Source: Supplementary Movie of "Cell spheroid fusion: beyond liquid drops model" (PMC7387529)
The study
The authors make spheroids from two primary human eye cell cultures, limbal mesenchymal stem cells (L-MSC, mesenchymal) and retinal pigment epithelium cells (RPE, epithelial). They examine spheroid structure, measure mechanical properties by nanoindentation, and analyse the fusion of spheroid pairs with a model made for viscous liquid drops.

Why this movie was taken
To follow pairs of spheroids placed in contact. Three panels side by side, labelled in the frames: L-MSC+L-MSC (left), RPE+RPE (middle), L-MSC+RPE (right). Greyscale transmitted-light images, no fluorescent marker; nothing in the frames says which spheroid of the mixed pair is which. The printed clock (top right) runs from 0 h to 75 h 49 min 31 s over 152 frames, so about 30 min per frame. No scale bar; the paper gives mean initial diameters of about 200-250 µm for 7-day-old spheroids. The spheroids are probably 7 days old and untreated, but age and culture set-up are not stated for the movie.

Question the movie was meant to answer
How do the outline and contact region of each pair change over time, and do the three pairings behave alike or differently?

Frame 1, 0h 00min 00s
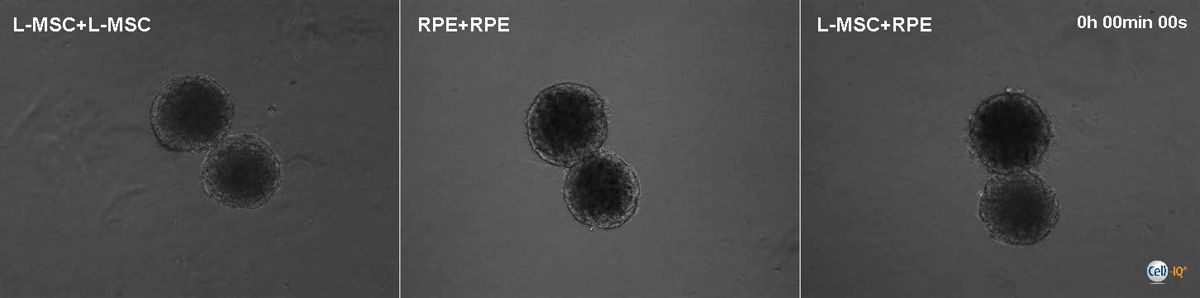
Each spheroid is a small tissue of human eye cells that have pulled themselves into a ball: cadherin junctions and secreted matrix hold the cells together, while actomyosin tension, probably strongest in the surface layer, keeps the outline round. When two such balls touch, cells at the contact can bind each other, and cohesion plus cortical tension then tends to widen the neck and shrink the free surface, much as two viscous drops merge. Cells are not passive fluid, however; they contract, crawl, remodel matrix and can jam. The pairings therefore ask whether mesenchymal L-MSC, epithelial RPE and a mixture of the two differ in how fast, and how completely, they do this.

At time zero the pairs have met but not merged. Every spheroid is still nearly circular, and each pair has a narrow contact with deep clefts on either side, so any adhesion there has not yet reshaped the tissue. Dense centres block the light, while the thinner margins pass more of it, which reflects thickness and packing and is not evidence of dead cores. In the mixed pair a boundary remains traceable between the partners. One partner is darker and may be the RPE, whose spheroids look dark and mottled in their own pair, but opacity alone cannot identify it.

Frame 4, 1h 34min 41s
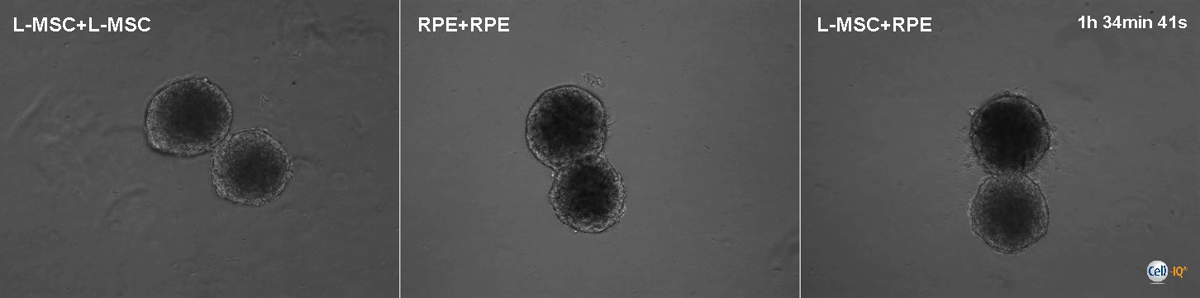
The pairs are still settling into contact, with little merging so far. Cells at each contact have probably begun to form their first adhesions, enough to act as a hinge but too few to pull the tissues together. The lower RPE spheroid swings beneath its partner, as does the paler spheroid of the mixed pair, mostly within the first 35 minutes; the L-MSC pair shifts more gradually. The spheroids stay in contact throughout, which fits weak tethering, but passive rolling or medium flow could also move them, so this is not proof of active traction.

Only the RPE neck looks slightly wider, and the pivot may account for part of that. The L-MSC and mixed pairs do not shorten, and their clefts stay deep. The upper L-MSC spheroid does change: a broad, pale margin with a blunt corner appears on its flank away from the contact, enlarging its outline by roughly a tenth, while its partner changes less. Surface cells may be spreading outward there, or rotation may have brought a thin rim into profile. No ranking of fusion speed is justified yet.

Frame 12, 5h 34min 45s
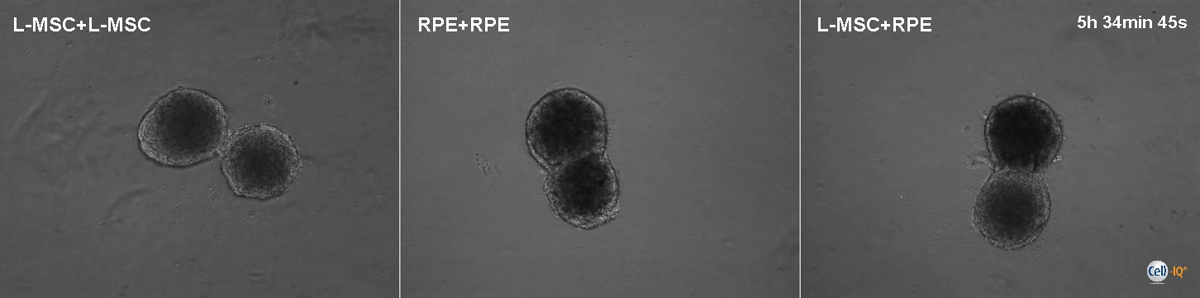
The RPE cells are now turning contact into cohesion. Their pair shortens by a few percent, the two dense centres draw closer, and the neck is broader with shallower clefts. New cell-cell bonds probably hold the contact while surface actomyosin tension pulls it wider. The change is gradual and persists after the early pivot, so the wider neck is no longer just a viewing-angle effect. The mixed pair follows more modestly: it tilts, shortens slightly and thickens at the neck, yet the boundary between partners stays traceable, so adhesion across cell types has not visibly mixed them.

The L-MSC pair remains hinged. Its lower spheroid swings back and forth without coming closer, and the contact stays narrow. The upper keeps its pale bulge, whose corner sharpens near 3 h and then rounds, while the lower turns angular, consistent with uneven contraction or protrusion at the surface or with rolling. This suggests delayed adhesion, which is not the same as slow fusion once attached.

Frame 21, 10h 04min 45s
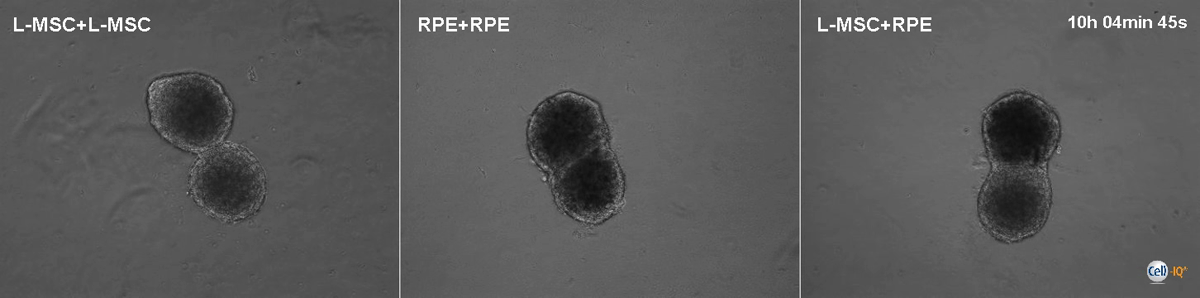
The mixed pair is now joining across cell types. Its sharp clefts have rounded into a smooth, shallow waist and its neck is clearly wider, though the pair has shortened only slightly. L-MSC and RPE cells at the contact probably share enough adhesion for surface tension to pull a continuous outer layer across the junction. The dark and pale partners remain distinct, so this is joining without visible mixing.

The RPE pair continues its slow compaction: it shortens by a few more percent and its dense centres move closer, but a paler seam still separates them.

The L-MSC partners still pivot without drawing together. The lower one swings beneath its neighbour, mostly between 6 and 8 h, then nearly stops. That slowing could mean a firmer hold, since the contact may be slightly broader, but it could also be simple mechanical settling. The lower spheroid rounds up while the upper develops a blunt corner away from the contact, which suggests uneven surface contraction or rotation, not fusion.

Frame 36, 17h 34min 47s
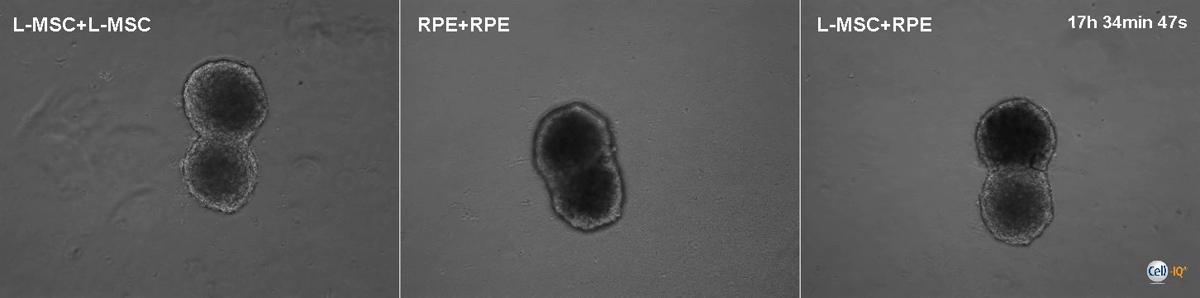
The L-MSC spheroids now shift from hinging to fusing. Their dense centres start to approach near 12 h, while the pair is still swinging into line, and end about an eighth closer than at 10 h; the neck broadens most clearly from about 15 h. By 17.5 h the curved border at the contact has faded into a continuous outer layer. Cells there have probably built enough adhesions, and perhaps shared matrix, for surface contraction to pull on the joint. The swing ends at about 14 h and gives way to slight rocking, as a stiffening joint would allow. The upper spheroid also loses its blunt corner. This supports delayed attachment, though why it was delayed remains unknown.

The RPE pair goes on compacting slowly: its dense centres approach and the waist grows shallower, although a softer focus makes the rim look thicker and the fading seam harder to judge.

The mixed pair nearly plateaus, with only slight shortening. Its waist and internal boundary persist, so the partners are joined but not visibly intermixed. Unequal stiffness or limited cross-type cohesion could explain that.

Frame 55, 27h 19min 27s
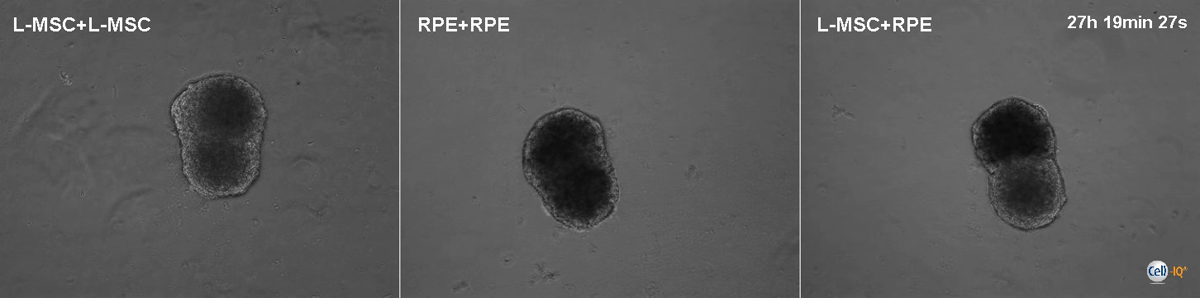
The L-MSC pair is now fusing fastest of the three, so its late start was not a sign of weak fusion. Its cells pull the joint together in about 5 h, then slow. By 27 h the pair is about a fifth shorter and its neck nearly as wide as the lower spheroid, although two dense centres remain. Strong mesenchymal actomyosin contraction across the new adhesions probably drives this, with the pull weakening as the curvature at the neck flattens. The upper partner's corner returns, sharpens until about 26 h, then blunts, so its earlier loss was temporary; local contraction or surface-cell protrusion could explain it, and a passive drop would not.

The RPE cells keep compacting slowly into an oval with a small remaining notch; the abrupt thinning of their rim near 22 h is refocusing.

The mixed pair leaves its near-plateau, shortening by almost a tenth and bending at the joint around 25 h. Its waist and internal boundary persist, so cohesion increases without visible mixing.

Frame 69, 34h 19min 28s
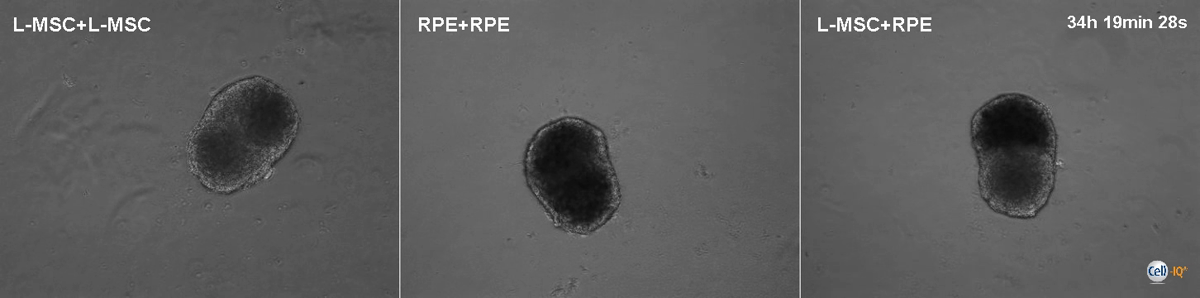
The L-MSC pair now behaves as one tissue. Its remaining waist fills by about 30 h, leaving a smooth oval, then between 32 and 34 h the whole body turns by roughly 40 degrees. Its two dense centres turn together, whereas earlier the partners pivoted at the joint, so the junction now carries load. Uneven traction by surface cells or release of a local attachment could drive the turn; flow is also possible. The pair does not shorten further. Its centres were closest at about 27–29 h and by 34 h are nearly a tenth farther apart, so the outline has rounded without the interiors merging, and the joint may already be stretching or the body lying flatter. A small tag on one flank may be protruding or shedding cells.

The mixed pair gains most in compaction: it straightens from about 29 h, shortens by roughly 5–8% and its waist shallows. Its internal boundary flattens but stays sharp, suggesting a stronger shared interface with little cell mixing.

The RPE pair changes only slightly; its small notch persists, consistent with slow relaxation or partial jamming.

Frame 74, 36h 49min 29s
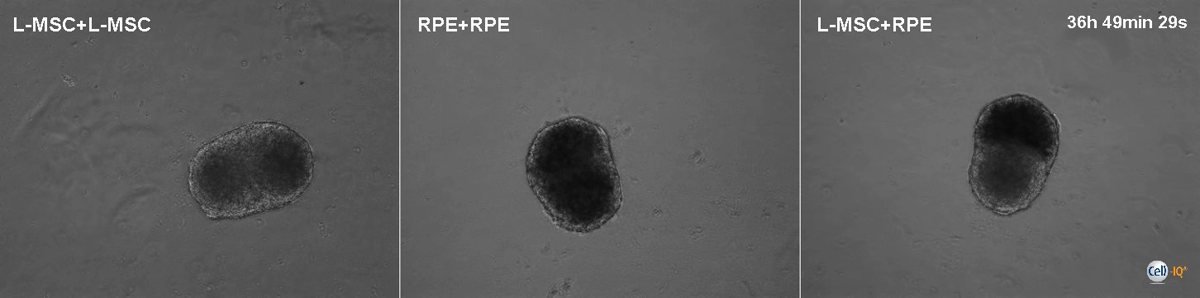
The L-MSC pair now moves as a single mechanical body. It turns by a further 60 degrees or so in the first hour, pauses for about half an hour, then swings back roughly 30 degrees. Both dense centres turn together, so the joint transmits force without visibly bending, though their spacing widens by several percent. The reversal makes steady rolling in one direction unlikely; surface cells gripping and releasing the substrate, or a stretched tether recoiling, would fit better, though disturbance of the medium remains possible. Fusion itself does not advance: the paler seam persists, and the corner appearing at one end by 36.8 h suggests local pulling or protrusion.

The mixed pair also turns slightly after about 35.8 h, with its internal boundary tilting alongside its axis, so its joint probably carries load too. It hardly shortens, and its dark and pale partners stay unmixed.

The RPE pair shows no clear change beyond a slight shortening; its residual notch and seam remain, consistent with very slow relaxation.

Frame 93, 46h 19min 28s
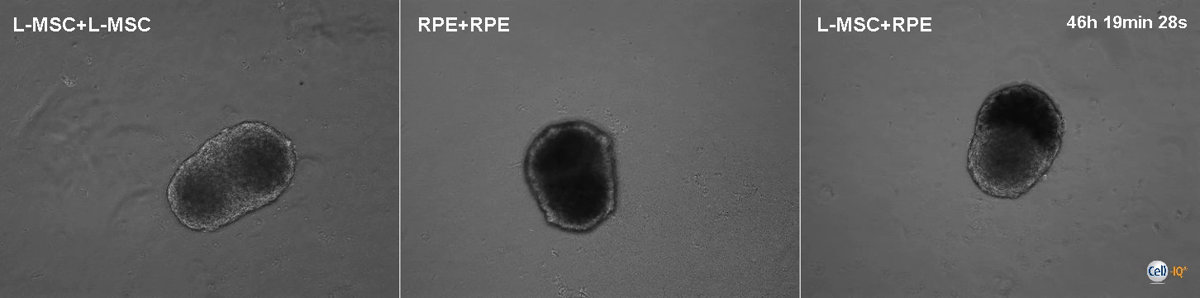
The L-MSC pair stops closing up and lengthens again, which surface tension alone would not produce. Its outline grows by about 6% and a very shallow waist reappears, while the dense centres end only a few percent farther apart. The whole body rocks, first back and then forward, ending turned by roughly 15 degrees, and the corner at one end blunts by about 40 h. Surface cells pulling outward or elastic recoil could stretch the joint, but a pair previously tipped out of the image plane and now lying flatter would look the same. So the smooth oval seen earlier may have overstated fusion.

The mixed pair keeps compacting: it becomes slightly shorter and broader, and its waist fills further on one side. Its internal boundary tilts and curves, with the dark partner capping the pale one. Unequal cohesion could favour such partial wrapping, though overlap after rotation is also possible; sorting is not established.

The RPE pair shortens little. Its seam fades, partly through defocus, but its notch and angular outline persist, suggesting local surface tension or jamming still resists rounding.

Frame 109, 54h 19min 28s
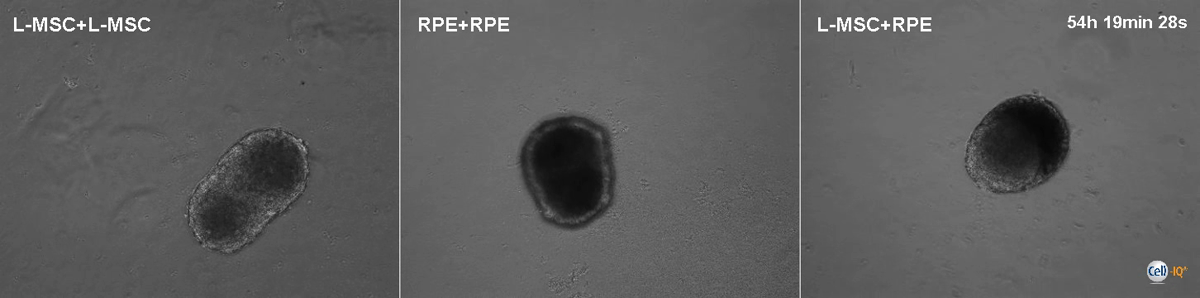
The mixed pair is now rounding into a single body, with its dark partner lying as a crescent around the pale one. Its last waist fills and its outline shortens to a broad oval, while the body turns by roughly 30-40 degrees, mostly between 51 and 53 h. The dark tissue, a cap at 46 h, now reaches farther along one flank, and the pale partner keeps a rounded edge against it. In other tissue pairs, the less cohesive partner tends to spread over the more cohesive one [PMC2912296], so partial envelopment is plausible. However, the pale centre also darkens, as it would if out-of-plane rotation overlapped the partners. Either way, the two remain segregated.

The L-MSC pair goes on lengthening, by about 5%, and its dense centres move nearly a tenth farther apart while the body narrows slightly. It also turns by about 15-20 degrees, largely after 53 h. Closure is therefore slowly reversing, not just incomplete; elastic interiors or outward pull by surface cells could do this, and narrowing is not what simple tilting of a round-sectioned body would give.

The RPE pair barely shortens; its smoother rim and fainter seam partly reflect defocus.

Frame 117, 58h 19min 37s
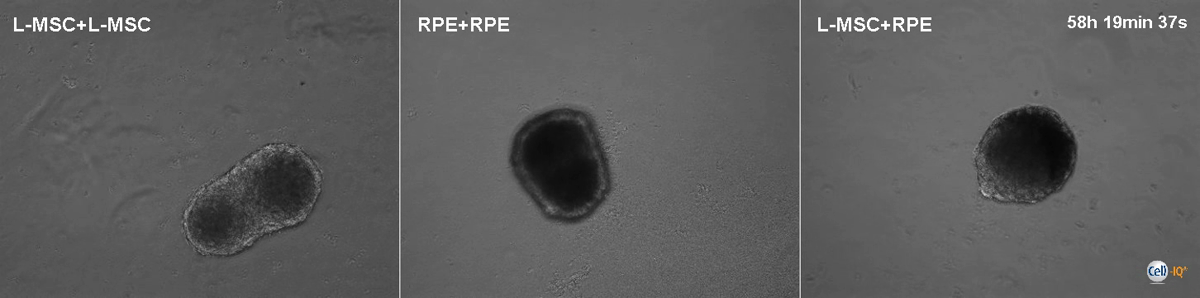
The mixed pair finishes closing its outline, becoming nearly round, while its internal arrangement becomes harder to read. The formerly pale centre keeps darkening and the crescent's edge blurs into a gradient, though the body still runs from a pale margin on one side to its darkest tissue on the other. The dark partner may be spreading over the pale one, but a body tipping out of plane would stack the two along the light path and look equally round, so neither complete envelopment nor mixing is shown. From about 56 h the pale margin pushes out a blunt corner that sharpens by 58 h. Cells there are probably protruding or contracting unevenly, so the surface remains active and not simply drop-like.

The L-MSC pair turns by roughly 20 degrees, mostly between 55 and 56 h, with both centres moving together. It lengthens a little more, its centres move several percent farther apart and its waist looks slightly deeper, so closure is still reversing. The RPE pair tilts slightly without clear shortening, and its flattened flank and corners persist, consistent with a stiff or jammed tissue.

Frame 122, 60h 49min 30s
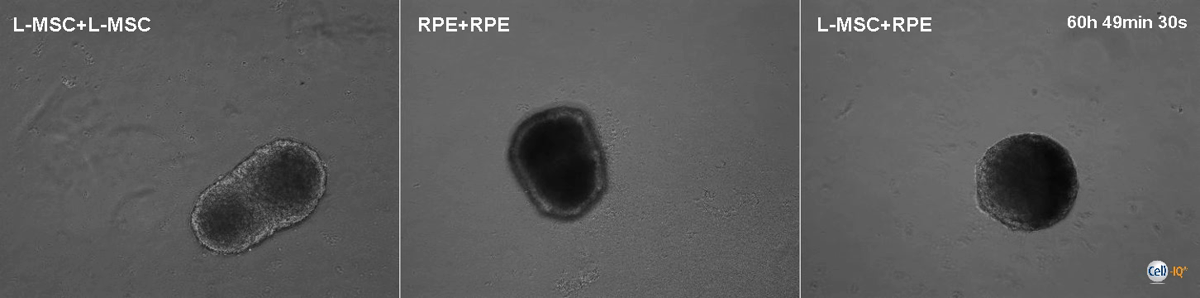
The mixed pair pulls in its surface bulge and rounds up again. The blunt corner at its pale margin retracts steadily over about 2 h, leaving only a small facet. Surface-cell protrusions are probably withdrawing while cortical actomyosin tension smooths the outline, although a turn of the body could also hide the corner. In the last half hour the whole body jumps by nearly a fifth of its diameter and turns, carrying its pale margin along. Such an abrupt shift without deformation fits rolling, release of a weak attachment to the dish or disturbed medium better than fusion. After it, the dark tissue shows again as a distinct band on the flank opposite the pale margin. The partners are therefore still segregated, and the blurring before the jump came at least partly from the viewing direction; how far one wraps the other out of view remains unknown.

The L-MSC pair stops lengthening: its outline and the spacing of its two centres hold to within a few percent, and its waist persists. The RPE pair keeps its flattened flank and corners, with no measurable rounding.

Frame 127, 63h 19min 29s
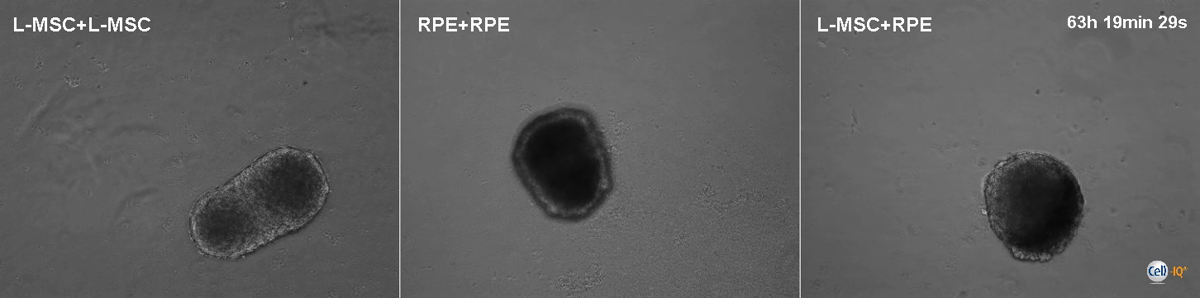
The mixed pair rolls, and a different part of its surface comes into profile. Over the interval the body moves by about a fifth of its diameter and its dark crescent swings round by roughly 40 degrees. A ragged, granular lobe appears at one end within the same half hour, near 62.8 h, as the largest part of that turn, and persists at 63.3 h, leaving the formerly round outline slightly elongated. Rotation probably revealed a patch of loose or protruding surface cells; new protrusion where cortical tension has weakened is possible but less needed. A tiny fragment on the pale flank at the end may be a protruding or shed cell. The dark crescent and pale margin stay on opposite sides with a clear edge between the dark tissue and the rest, so the partners are neither mixed nor visibly enclosed one by the other.

The L-MSC pair drifts slightly, and its waist looks a little shallower on one flank, but its two centres keep their spacing, so there is no clear renewed fusion. The RPE pair keeps its angular outline; its sharper rim is probably a focus change, not compaction.

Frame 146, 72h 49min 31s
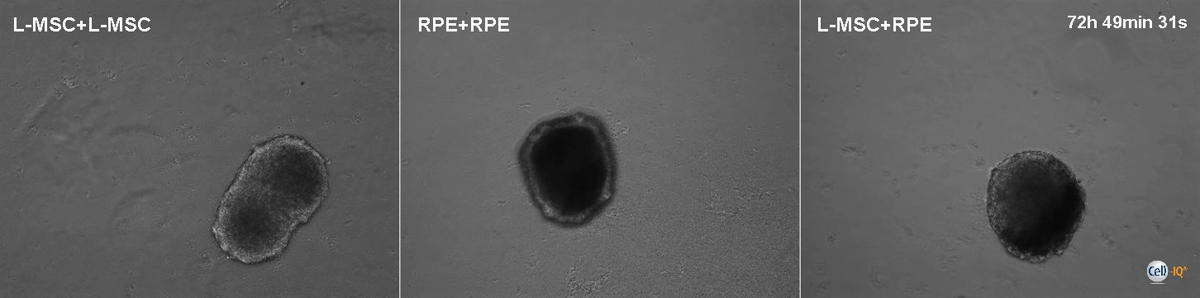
The L-MSC pair resumes compaction, but unevenly. Its dense centres draw steadily closer from about 64 h, by roughly a sixth in all, while the outline keeps its length until about 68 h, then shortens by about 5% as the body broadens and turns by about 20 degrees. A sharp cleft opens on one flank near 72 h as the opposite flank stays nearly straight, so this is not even filling of the waist by surface tension. Stronger surface contraction on one side may be bending the joint and buckling the outer layer on the inside of the bend; tipping out of plane would also bring the centres together, though it would not easily explain a one-sided cleft. The earlier picture of a joint that does not bend may therefore no longer hold.

The mixed pair's surface stays active. Its ragged lobe gradually blends into a rough, rounded rim, consistent with surface cells being drawn back in, and a small bright bulge pushes out on the pale flank near 66–68 h and is withdrawn by about 70 h. Its dark crescent and pale flank keep their extents, so dark tissue is not visibly advancing over the pale side. The RPE pair shifts slightly without clear rounding.

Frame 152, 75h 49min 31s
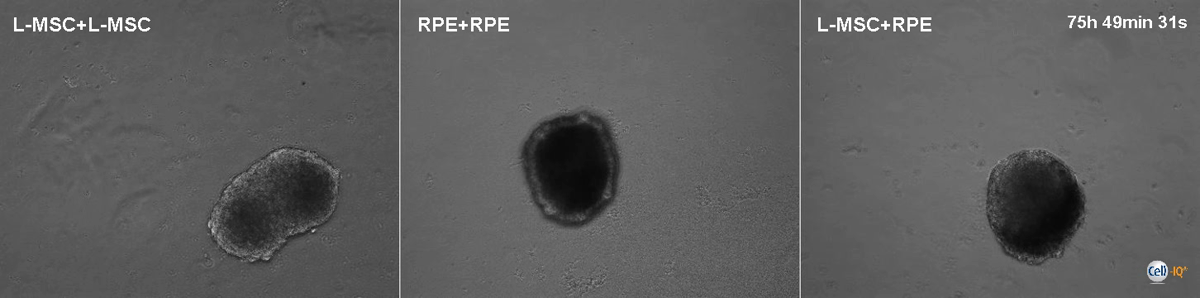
The L-MSC pair relaxes its one-sided fold while its interiors stay apart. The sharp cleft opens into a broad, shallow notch, mostly by about 74 h, as the whole body turns by about 20 degrees. The dense centres draw no closer, so the earlier approach does not develop into renewed fusion. Surface cells may have released uneven tension and let the outer layer unbuckle, though rotation could also have moved the fold out of profile; the bending inferred at 72.8 h was at most temporary. A tiny bright particle carried on that flank from 73.8 h could be a shed cell or debris.

The RPE pair keeps its facets, and the mixed pair its rough rim, with dark tissue still capping one side and a paler flank opposite. By the end the pairings differ: L-MSC fused fastest after a delay, then partly re-lengthened and kept two centres; RPE compacted slowly and early; and the mixed pair closed late without visibly mixing. A single viscous-drop relaxation does not capture the turning, bulging and reversals, and one pair of each type cannot establish a general ranking.

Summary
Each spheroid is a cohesive tissue: adhesion at a new contact lets surface actomyosin tension probably widen the neck and shrink the free surface, while stiff, matrix-rich or jammed interiors resist. At 0 h all pairs only touch. The RPE pair compacts first, its neck visibly wider by about 5.5 h, and slowly becomes a faceted oval that hardly shortens after about 40 h. The mixed pair gains a smooth waist by 10 h, nearly plateaus, then shortens again with its boundary still sharp at 36.8 h; it looks almost round by 58–61 h and slightly elongated at the end, with dark tissue still capping one side. The L-MSC pair pivots until about 14 h while its centres begin to approach, broadens rapidly from 15 h and forms a smooth oval by 30 h. It then turns as one body and reverses: its dense centres move about 40% farther apart between 29 and 59 h and its outline lengthens by nearly a fifth as it narrows. Centres approach again from about 64 h, but the pair ends notched with two of them. From first to last frame the RPE and mixed outlines shorten by roughly a quarter, the L-MSC outline by only about a tenth. Turning, corners and lobes show that the pairs do more than relax passively, though rolling may contribute.

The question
The movie answers this partly. Outlines and necks clearly change differently: RPE joins early and compacts steadily (5.6, 17.6, 36.8 h), L-MSC starts late, closes fastest and then partly reverses (17.6, 30, 58.3, 75.8 h), and the mixed pair joins early but rounds late (10, 36.8, 60.8 h). Speed, onset and final closure therefore give different rankings. A monotonic viscous-drop model could describe only parts of these courses. Contact inside the tissue is less clear: opacity and defocus hide the RPE seam after about 46 h, and rotation blurs the mixed boundary at about 56–60 h before it shows again. One pair per type, without a scale bar, cannot establish general differences or material properties.

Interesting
1. The L-MSC pair re-lengthens for about 30 h after closing. Its width falls by roughly a tenth as its length grows, as in real stretching at constant volume, and tilt of a round-sectioned body would not narrow it. Stored elastic stress or outward surface traction could do this; confidence is moderate, since the third dimension is unseen. Test with three-dimensional light-sheet imaging and blebbistatin added at closure, or laser cuts across the neck to measure recoil.

2. The mixed partners stay segregated throughout: dark tissue forms a crescent by 54 h and still caps one side at the end. The dark partner is probably RPE, because it blocks light about as strongly as the RPE pair while the pale one is close to the L-MSC pair. Persistent segregation is fairly certain; envelopment is tentative. It could reflect unequal cohesion or contractility; in other aggregates the more cohesive tissue is the one enveloped [PMC2912296]. Label each cell type, section the pairs at intervals and perturb cadherins or myosin.

3. Surface corners and lobes appear and vanish, in L-MSC at 1–3, 26 and 37 h and in the mixed pair at 58, 63 and 67 h, sometimes alongside whole-body turns; the 63 h lobe came with a roll. Local contraction, protrusion or dish attachment could cause them; confidence in an active cause is low to moderate. Compare non-adhesive and adhesive dishes using membrane and actin reporters, with beads tracking flow.

